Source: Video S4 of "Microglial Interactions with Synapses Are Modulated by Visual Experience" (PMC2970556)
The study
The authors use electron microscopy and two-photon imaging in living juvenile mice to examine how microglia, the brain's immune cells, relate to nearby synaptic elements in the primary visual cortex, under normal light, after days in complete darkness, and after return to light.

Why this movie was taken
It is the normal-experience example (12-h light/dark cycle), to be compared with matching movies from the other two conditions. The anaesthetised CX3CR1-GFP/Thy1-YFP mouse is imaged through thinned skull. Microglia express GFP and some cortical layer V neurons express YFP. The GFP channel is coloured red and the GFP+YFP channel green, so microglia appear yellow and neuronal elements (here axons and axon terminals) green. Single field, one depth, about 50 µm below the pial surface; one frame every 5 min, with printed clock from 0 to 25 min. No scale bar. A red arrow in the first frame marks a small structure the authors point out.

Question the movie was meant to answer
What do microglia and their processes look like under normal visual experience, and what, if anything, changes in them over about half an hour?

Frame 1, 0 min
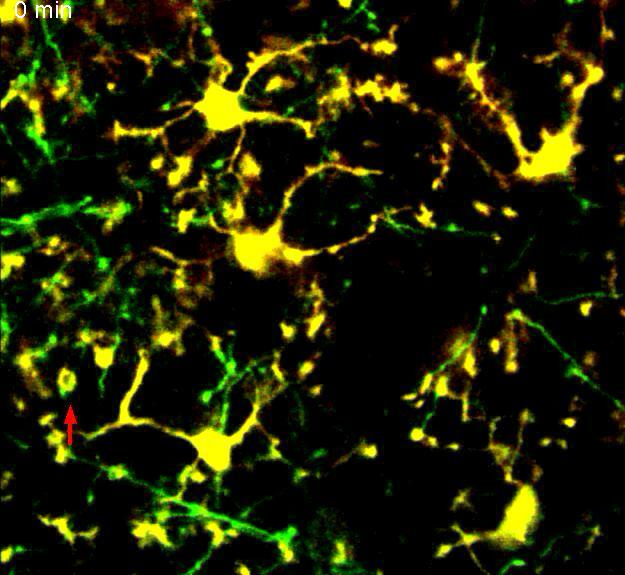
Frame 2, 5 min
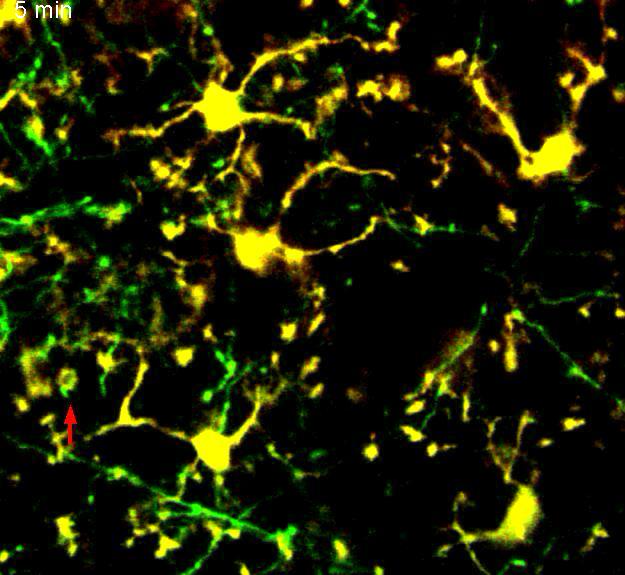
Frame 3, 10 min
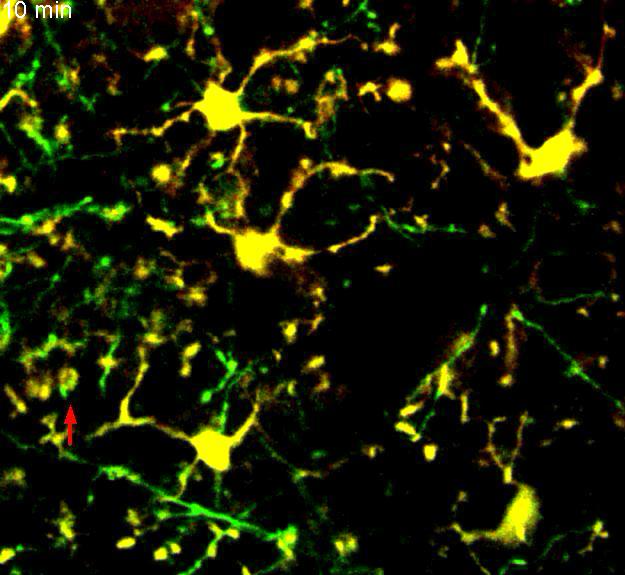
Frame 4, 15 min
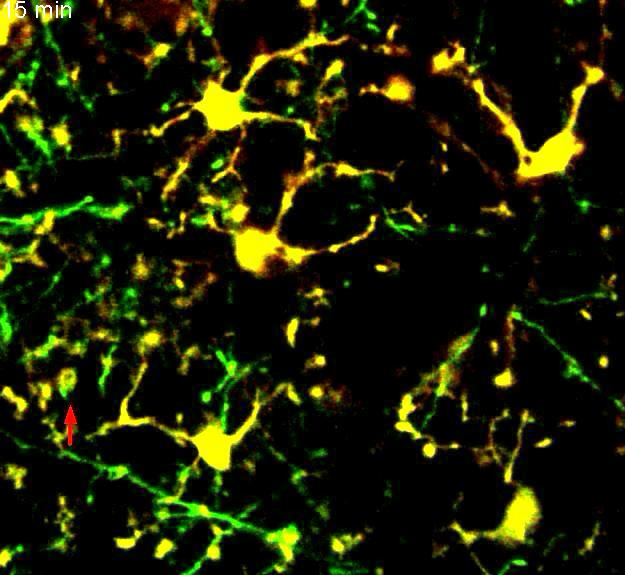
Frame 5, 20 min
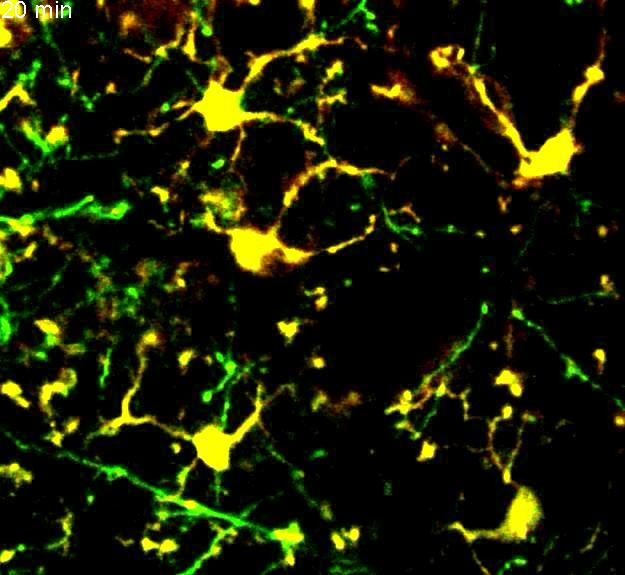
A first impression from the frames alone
A microglial ring keeps its size and place for at least 15 min, far longer than nearby free tips, then fades without visible uptake. Seen: the ring with a dark centre is recognisable at 0, 5, 10 and 15 min, while many neighbouring tips change within one interval. It dims at 20 min beside a stout process and is barely recognisable at 25 min. Curls elsewhere, such as the upper-right cell's loop at 20 min, last about one frame. Established: microglia can form cup- or ring-shaped phagocytic structures. Inference: this may be a separate, longer-lived class of tip, such as a stalled cup, an inclusion of unlabelled material, or a probing loop that opens again. Its presence under normal vision suggests such structures are not limited to altered experience. A vertical tube cut in cross-section, or loss of focus at the end, remains possible.

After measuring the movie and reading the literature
Stable microglial ring under normal light
In one mouse with normal visual experience, a single ring about 2.5 µm across in the microglial channel, beside a bit of axon, stayed in place for at least 15 minutes, and more faintly to 20, while most nearby tips changed; one image plane cannot show what it is or why it dimmed, and the authors had already pointed it out as cup-like.

What cannot be tested comes first. This ring has no depth stack, no label for its contents and no second control example. Its identity as a phagocytic cup, and the cause of its dimming, are inferences.

What is seen is simple. Microglial tips in healthy cortex usually change within minutes; the arrowed structure in this control movie does not. In the microglial channel it is a ring with a dark centre at 0, 5, 10 and 15 min, and fainter at 20 min, about 2.5 µm across and wandering by about half a micrometre or less. Its colour ratio matches microglia rather than the nearby axon. At 15 min the median of 40 microglial objects keeps 33% of its starting outline, against 94% for the ring.

Two qualifications matter. First, one ring chosen by the authors cannot define a class. It lies in the upper tail of stability, where 2 of 40 objects, including the ring, stay at least 70% overlapping through 20 min. By a second measure, patch correlation, it stands out at 15 min (92nd percentile) but is average at 20 min (52nd), when a stout process has reached its rim. Second, the ending is ambiguous. Two nearby axons also dim, but the arm of the neighbouring cell hardly does, and global sharpness does not fall. Focus drift and true remodelling cannot be separated in one plane. The adjacent YFP fragment remains at 25 min, yet uptake of unlabelled contents would be invisible.

The best reading is a stable cup-like ending (about 55%), from shape, persistence and likeness to the paper's cups. A section through a fixed loop or hook is the main rival (about 28%): an open hook in S5 persists for 15 min and is detected as a ring. S2 and S3 show that cup-like tips exist in this preparation, but no comparable lasting closed ring was found in S5 or S6 (0 of 2).

The paper already says this object resembles a phagocytic cup near axons, that cups are commoner in the dark than in controls, and that two dark-adapted cups were stable for 15 min. What I did not find in the passages read is the control ring's lifetime. In spinal cord slices, control cups last 5.6 min on average, so this would be a long example of a known structure. In hippocampal cultures, presynaptic nibbling apparently proceeds without cups. The original 1 µm stacks could settle both identity and ending.

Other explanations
1. Optical section of a stationary tube, hook or loop, with no phagocytic role (about 28%). For: one plane; axial 1/e radius 1.3 µm is comparable with the ring; an S5 hook lasts 15 min and is picked up by the ring detector. Against: rim closed and nearly constant in place to 15 min.
2. Hollow closed inclusion or phagosome in a swelling (about 12%). For: dark centre, stability; the paper's electron microscopy shows inclusions in control microglia. Against: nothing direct; untested.
3. YFP bouton or crosstalk (about 4%). Against: red/green 0.85-0.94 through 20 min, near the microglial arm (0.95-1.03) and unlike the nearby axon (0.26-0.36). It falls to 0.77 at 25 min.
4. Noise, compression or repeated frames (about 1%). Against: correlation of the field to frame 1 falls 0.84 to 0.60.
For the fade: local focus/brightness drift (about 50%; two nearby axons dim, ring partly follows whole-frame brightness) versus real remodelling when the stout process arrives (about 40%; it meets the rim at 20 min; global sharpness does not fall), other 10%.

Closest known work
Nearest: PMC2970556 (source, opened in passages). Same ring flagged as cup-like in control; stable cups over 15 min reported in dark-adapted animals. Left as new: only a measured persistence of one such ring in one control field.
PMC7250868 (opened in passages): two-photon imaging of CX3CR1-GFP spinal cord slices; control-side microglia form 3.13 cups per cell per 30 min, mean duration 5.6 ± 0.7 min (8.5 ± 1.6 min after axotomy, p = 0.0508). Same structure class with a lifetime measure; differs in tissue, slice preparation and a shorter mean lifetime.
PMC5964317 (opened in passages): hippocampal cultures; presynaptic trogocytosis within minutes, apparently not by phagocytic cups; cautions against reading a ring beside an axon as uptake.
PMC4596010 (search opening only, not opened): cups in normal developing rat cerebellum; no lifetime seen.

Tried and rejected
First ring-detector run returned nothing and was rewritten. The detector finds the known ring but also gaps and hooks, so its counts were not used as cup frequencies. Rejected as sources of the ring: lateral drift (at most 0.2 px), repeated frames, YFP crosstalk. Removal of the adjacent YFP tag: not seen, it is still there at 25 min. A distinct lifetime class: not supported; n = 1, upper tail of a continuous range, and patch correlation is average by 20 min. Whole-field defocus: not shown, global sharpness did not fall.

